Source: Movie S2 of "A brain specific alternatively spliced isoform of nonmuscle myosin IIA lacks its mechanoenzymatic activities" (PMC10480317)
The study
The authors compare two splice forms of the motor protein nonmuscle myosin IIA: NM IIA0, without an insert, and NM IIA2, with 21 extra amino acids in loop 2 of the motor head, near the actin-binding region. They test purified proteins made in insect (Sf9) cells with the baculovirus system.

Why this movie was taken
It is the in vitro motility assay for purified full-length NM IIA0, the non-inserted reference form. There are no cells. The myosin is fixed to a nitrocellulose-coated coverslip and treated with myosin light chain kinase to phosphorylate its regulatory light chains. Actin filaments labelled with rhodamine-phalloidin (red) are then added in buffer with 1 mM ATP at 30 °C and imaged by total internal reflection fluorescence microscopy. The myosin itself is not visible. Single panel; the printed clock runs from 00:00 to 00:50, apparently minutes:seconds. The paper gives frame intervals of 1 or 5 s without saying which applies here. Scale bar 10 µm.

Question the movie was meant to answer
How do actin filaments behave over time on a surface coated with this myosin, and do they change position?

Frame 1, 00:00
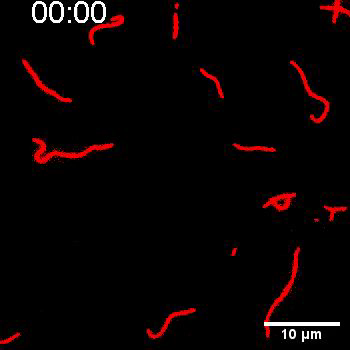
Phosphorylated NM IIA0 motors, fixed to the nitrocellulose, are holding rhodamine-phalloidin actin filaments against the coverslip. The motors are unlabelled, so actin must report on them. TIRF lights only the first 100-200 nm or so above the glass, so the sharp, continuous filaments here are lying on the surface rather than drifting in solution.

In such assays, each myosin head binds actin, swings its lever arm as it releases phosphate and ADP, then detaches when it binds fresh ATP. Light-chain phosphorylation relieves the inhibition of the heads, and because the motors are anchored, their strokes push the filament along with its pointed end leading. From other work, NM IIA is a slow motor, so any gliding should be far slower than on muscle myosin. The experiment asks whether this non-inserted form moves actin at all, setting the reference for NM IIA2.

The filaments range from fragments under about 1 µm to roughly 13 µm, are well separated and point in all directions. Several hold tight hooks or loops, much sharper than thermal bending of phalloidin-stiffened actin would normally sustain, so they are probably pinned at several points, by motors or by how they landed. A few cross or touch. One frame cannot show polarity or movement; displacement along a filament's own axis would be the test.

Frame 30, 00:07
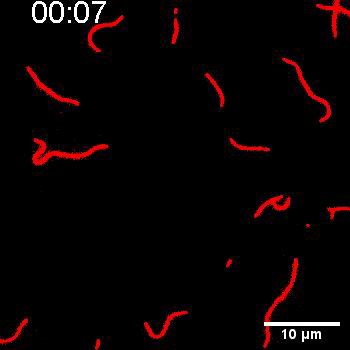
The phosphorylated NM IIA0 motors are moving actin. Filaments slide lengthwise in different directions, by roughly 0.7-2 µm over this interval, with both ends advancing together. The longest freely gliding filament shifts about 1.5 µm along its own S-shaped path with its length preserved, so this is neither drift nor growth. The steady, gradual progress fits many anchored heads, stroking out of step, sharing each filament; by polarity, the leading ends should be pointed ends.

Tails largely retrace the curves ahead of them: the S-shaped filament's hook shortens as its tail is drawn through, and a folded tail near the clock straightens. My earlier idea of static pinning was therefore wrong for these. Motors probably hold them along a track while propelling them. The looped shape above the scale bar opens for another reason: a filament about 5 µm long slides across a small hook that stays put. The zigzag filament keeps its bends while its far end moves inward, possibly because its front is impeded.

The actin picture changes once per clock second, which fits the paper's 1 s interval and gives about 0.1-0.3 µm/s. That is somewhat above the 0.08-0.09 µm/s reported for NM-2A in another gliding assay (PMC3724804).

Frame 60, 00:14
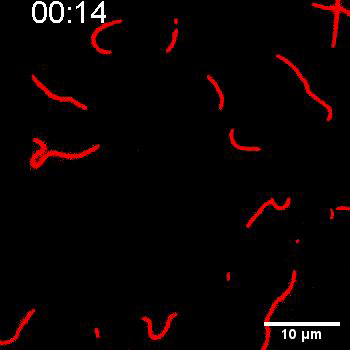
NM IIA0 keeps driving the actin lengthwise, and gliding filaments now slide off others that stay put. Freely sliding filaments advance about 1-2 µm, a pace similar to before. At 1 mM ATP, the anchored heads can probably keep cycling throughout.

In the zigzag filament the far end feeds in by about 1.2 µm while the opposite tip stays put, and the bend between them swells into a loop. This supports the idea of a blocked front, perhaps held by an inactive head, with motors behind it pushing the filament into a buckle.

Above the scale bar, the crossing filament's tip and tail advance together at about 0.2 µm/s, so its tail has been drawn across the hook's open mouth and now lies on its near arm. The two look like one folded filament, but the hook has not moved or changed shape, so no fold is being pulled open. At the edge a second such pair parts: a filament's tail slides across a fixed short fragment and clears it.

Elsewhere a free tip swings onto a new heading and the body follows, so heads ahead of it probably capture it and set the path. Tiny fragments also travel, up to about 2.5 µm.

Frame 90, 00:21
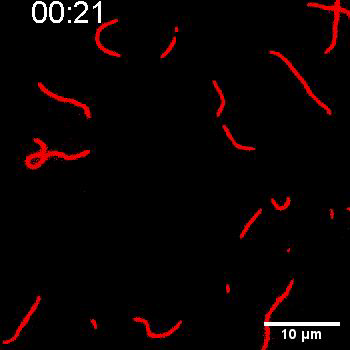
The NM IIA0 motors keep sliding actin, and one filament now glides clear of the hook it was crossing. Above the scale bar its tail leaves the hook's near arm at about 00:16, and by 00:21 its tip has advanced about 1.6 µm, with its length still near 5 µm. The hook, roughly 4 µm long, stays put with its shape unchanged. The tail crossed it at a steady pace and neither piece shortened, so two separate filaments parted and none was severed. The hook is probably gripped by heads that do not release, or stuck to the nitrocellulose. The edge fragment behaves alike, staying fixed as the filament that crossed it slides almost out of view.

Motors can therefore draw one filament across another, probably because heads on the surface beyond the crossing keep pulling.

The zigzag filament shows compression: its far end feeds in about another 1.4 µm, the front tip remains fixed and the loop rounds out, supporting the blocked-front reading. Unhindered filaments and tiny fragments still advance about 1-2 µm, so motor activity shows no obvious decline. The S-shaped filament's hooked tail straightens as it is drawn along.

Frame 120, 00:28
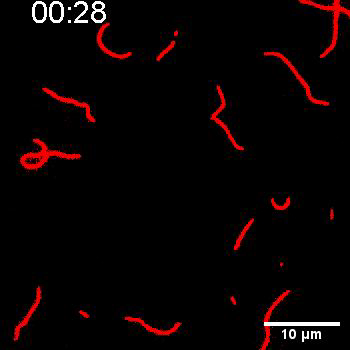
NM IIA0 still drives actin sliding, and two filaments now meet head-on. Near the centre, the upper filament advances toward its neighbour while the lower one travels about 1.7 µm the other way, until at about 00:27 their leading ends touch and look like a single kinked filament. Motors can thus push neighbours in opposite directions, each set by its own polarity.

On the left, a filament's tip stalls for about 5 s while its rear keeps advancing and sharpens the bend behind the tip; the tip then moves on along a new heading. A temporary hold, probably by a slow-releasing head, would explain this. The looped filament's tip stays blocked, and another 1.3 µm fed from behind widens its loop.

The small hook stays immobile while the filament that crossed it glides on by about 1.6 µm. The S-shaped filament's rear swings sideways, so probably few motors hold it there.

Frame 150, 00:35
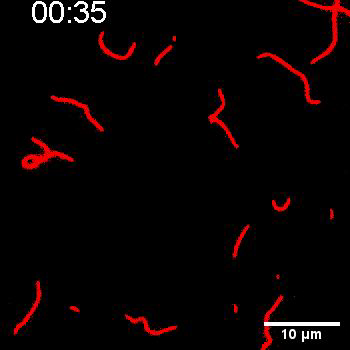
NM IIA0 keeps driving actin, and local jams now bend several filaments. In the filament along the bottom, one end barely moves while the middle folds into a zigzag and the opposite end draws slightly inward, so motors are probably pushing it against a held tip. The filament by the scale bar also kinks as its rear advances about 1.2 µm.

The looped filament behaves differently: about 1 µm more feeds in, yet its loop tightens into a teardrop with the strands at the neck side by side. Its tip arm straightens and shifts about 0.4 µm, so my "blocked" tip was not rigidly held. Heads under that arm may be pulling slack from the loop.

The head-on pair slows to roughly 0.5-1 µm, with a small overlap at the contact, which suggests mutual obstruction. Free filaments and fragments still glide about 1-1.7 µm; the left one threads through its bend. The small hook remains immobile, so the stalls look local, without a general loss of motor activity.

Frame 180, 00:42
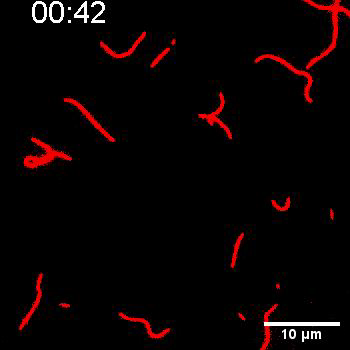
NM IIA0 motors keep the actin gliding, and several of the local jams now give way. The bottom filament's formerly held tip advances about 0.9 µm as its rear follows, and its front zigzag pulls out, so that hold was temporary, probably a slow-releasing head. The left filament slides about 1.8 µm at both ends and its kink straightens.

The head-on pair is also getting past each other. The lower filament's rear feeds in about 1.5 µm while a new tip emerges beyond the contact by a similar distance; the upper one's rear gains only about 0.4 µm and bows. Contact therefore slowed them without blocking both, and the emerging tip supports two separate filaments.

New slack forms in the S-shaped filament: its rear advances more than its front, and the middle bulges beside a neighbour's approaching tip. The teardrop loop now nearly stalls, with only about 0.3 µm fed in, and the small hook stays put. Free filaments and most fragments still move roughly 1-1.9 µm, so activity persists.

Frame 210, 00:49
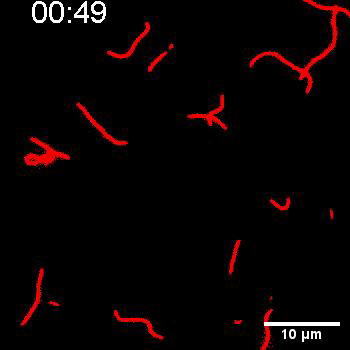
NM IIA0 is still propelling actin near the end of the movie, and motors now carry filaments across one another. Beside the S-shaped filament, the neighbour's tip reaches it and emerges about 1.6 µm farther on, while the S-shaped filament keeps sliding roughly 1 µm. Neither is stopped, so probably enough heads on each side of the crossing pull the tip over its neighbour.

The head-on pair resolves unequally: the lower filament's rear and emerging tip both advance about 1.4 µm, but the upper one gains only about 0.3 µm and bends more sharply, with its short tip beyond the junction nearly fixed. A local hold or the crossing itself could cause this.

The left filament's tip takes a new heading as its body advances 1.7-1.9 µm. The bottom filament's tail swings straight instead of retracing its hook, suggesting few attached heads there. The looped filament, small hook and one fragment barely move, so stalls remain local and continued gliding elsewhere shows sustained motor activity.

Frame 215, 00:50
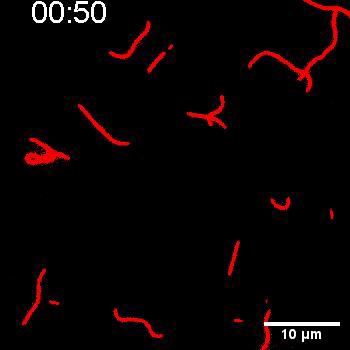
NM IIA0 is still sliding actin as the movie ends. Only one clock second passes, so each filament moves little, but free filaments such as the long one right of the looped filament advance about 0.2-0.3 µm at both ends, keeping their direction and roughly their earlier pace. There is no sign that the motors are running down.

At the crossing, the S-shaped filament's tail draws in by about 0.2 µm as its front advances. Its neighbour's short tip does not resolvably advance in this single second, too short a time to tell a stall from slow passage. In the central pair, the lower filament's tip swings sideways by about 0.35 µm. The lower-left filament's tip also swings as its rear follows, so these free ends are probably searching thermally for the next head.

The small hook only flexes, and the looped filament barely changes. Across the movie, phosphorylated NM IIA0 moves actin continuously, with stalls confined to particular filaments.

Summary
Phosphorylated NM IIA0 motors fixed to the nitrocellulose slide actin filaments lengthwise. Anchored heads bind actin, stroke, and let go when they bind ATP. The motors are invisible, so this cycle is known from other work; the movie shows only the actin.

From 00:00 to 00:07 most filaments advance with both ends moving together, usually with tails retracing the path of the tip. Free filaments keep this up to 00:50; the one on the left travels about 10 µm in total. Some filaments are held locally. The looped filament buckles while its tip stays put, its loop widens to 00:28, then tightens and feeding nearly stops by 00:42-00:50. Above the scale bar a filament about 5 µm long slides across an immobile hook, looks like one folded filament with it, and clears it at about 00:16; at the edge another clears a fixed fragment by 00:14. Two filaments collide at about 00:27, and one has slipped past by 00:42. By 00:49 another filament crosses its neighbour. Temporary holds release, and sliding shows no general decline.

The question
Yes, the filaments change position, and the movie answers this clearly. Comparing 00:00, 00:14, 00:28, 00:42 and 00:50, most filaments glide lengthwise in different directions at nearly constant length, which argues against stage drift, diffusion or actin growth. The immobile hook and edge fragment confirm that the field itself does not drift. A minority are held for part or all of the movie.

The actin picture changes once per clock second, which fits the paper's 1 s interval and gives about 0.1-0.2 µm/s for most free filaments over the whole movie. This is somewhat above the 0.08-0.09 µm/s reported for NM-2A in another gliding assay (PMC3724804) and close to the 0.13 µm/s of NM2-A myosin filaments on actin in methylcellulose (PMC5829915). A 5 s interval would make it about 0.02-0.04 µm/s, so the interval still needs confirming.

In the companion Movie S4, with NM IIA2 and the same clock, filaments stay in place throughout, so the two forms behave differently in these movies. There is no ATP-free or unphosphorylated control, so ATP dependence and the role of phosphorylation remain untested here.

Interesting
1. A tiny fragment near the top follows a short filament along the same path, with a nearly constant gap of about 0.5-1 µm from 00:00 to 00:50. They may be pieces of one severed filament following the same heads, or be joined by an unlabelled stretch. The co-movement is clear; its cause is unsure. Two-colour actin or uniform relabelling would tell.

2. Submicron fragments keep pace with long filaments and stay on the surface; the smallest travels about 8 µm from 00:14 to 00:49. Motors may be dense, clustered in myosin filaments, or attached for much of their cycle. Confidence is moderate. Lowering motor density, and comparing full-length myosin with single-headed fragments, would test it.

3. Loops, kinks and the immobile hook suggest active heads working beside slow-releasing or damaged ones, yet no filament followed here clearly breaks. The two apparent breaks are a mobile filament leaving a fixed one. In other gliding assays myosin does fragment actin, less so at lower motor density (PMC7948409), so the local loads here may be too small to sever it. Confidence is high for the two crossings and moderate for local holds. Blocking dead heads with unlabelled actin, which raised the motile fraction without slowing sliding in muscle heavy meromyosin (PMC6494787), should reduce the stalls; raising motor density should show whether breaks appear.

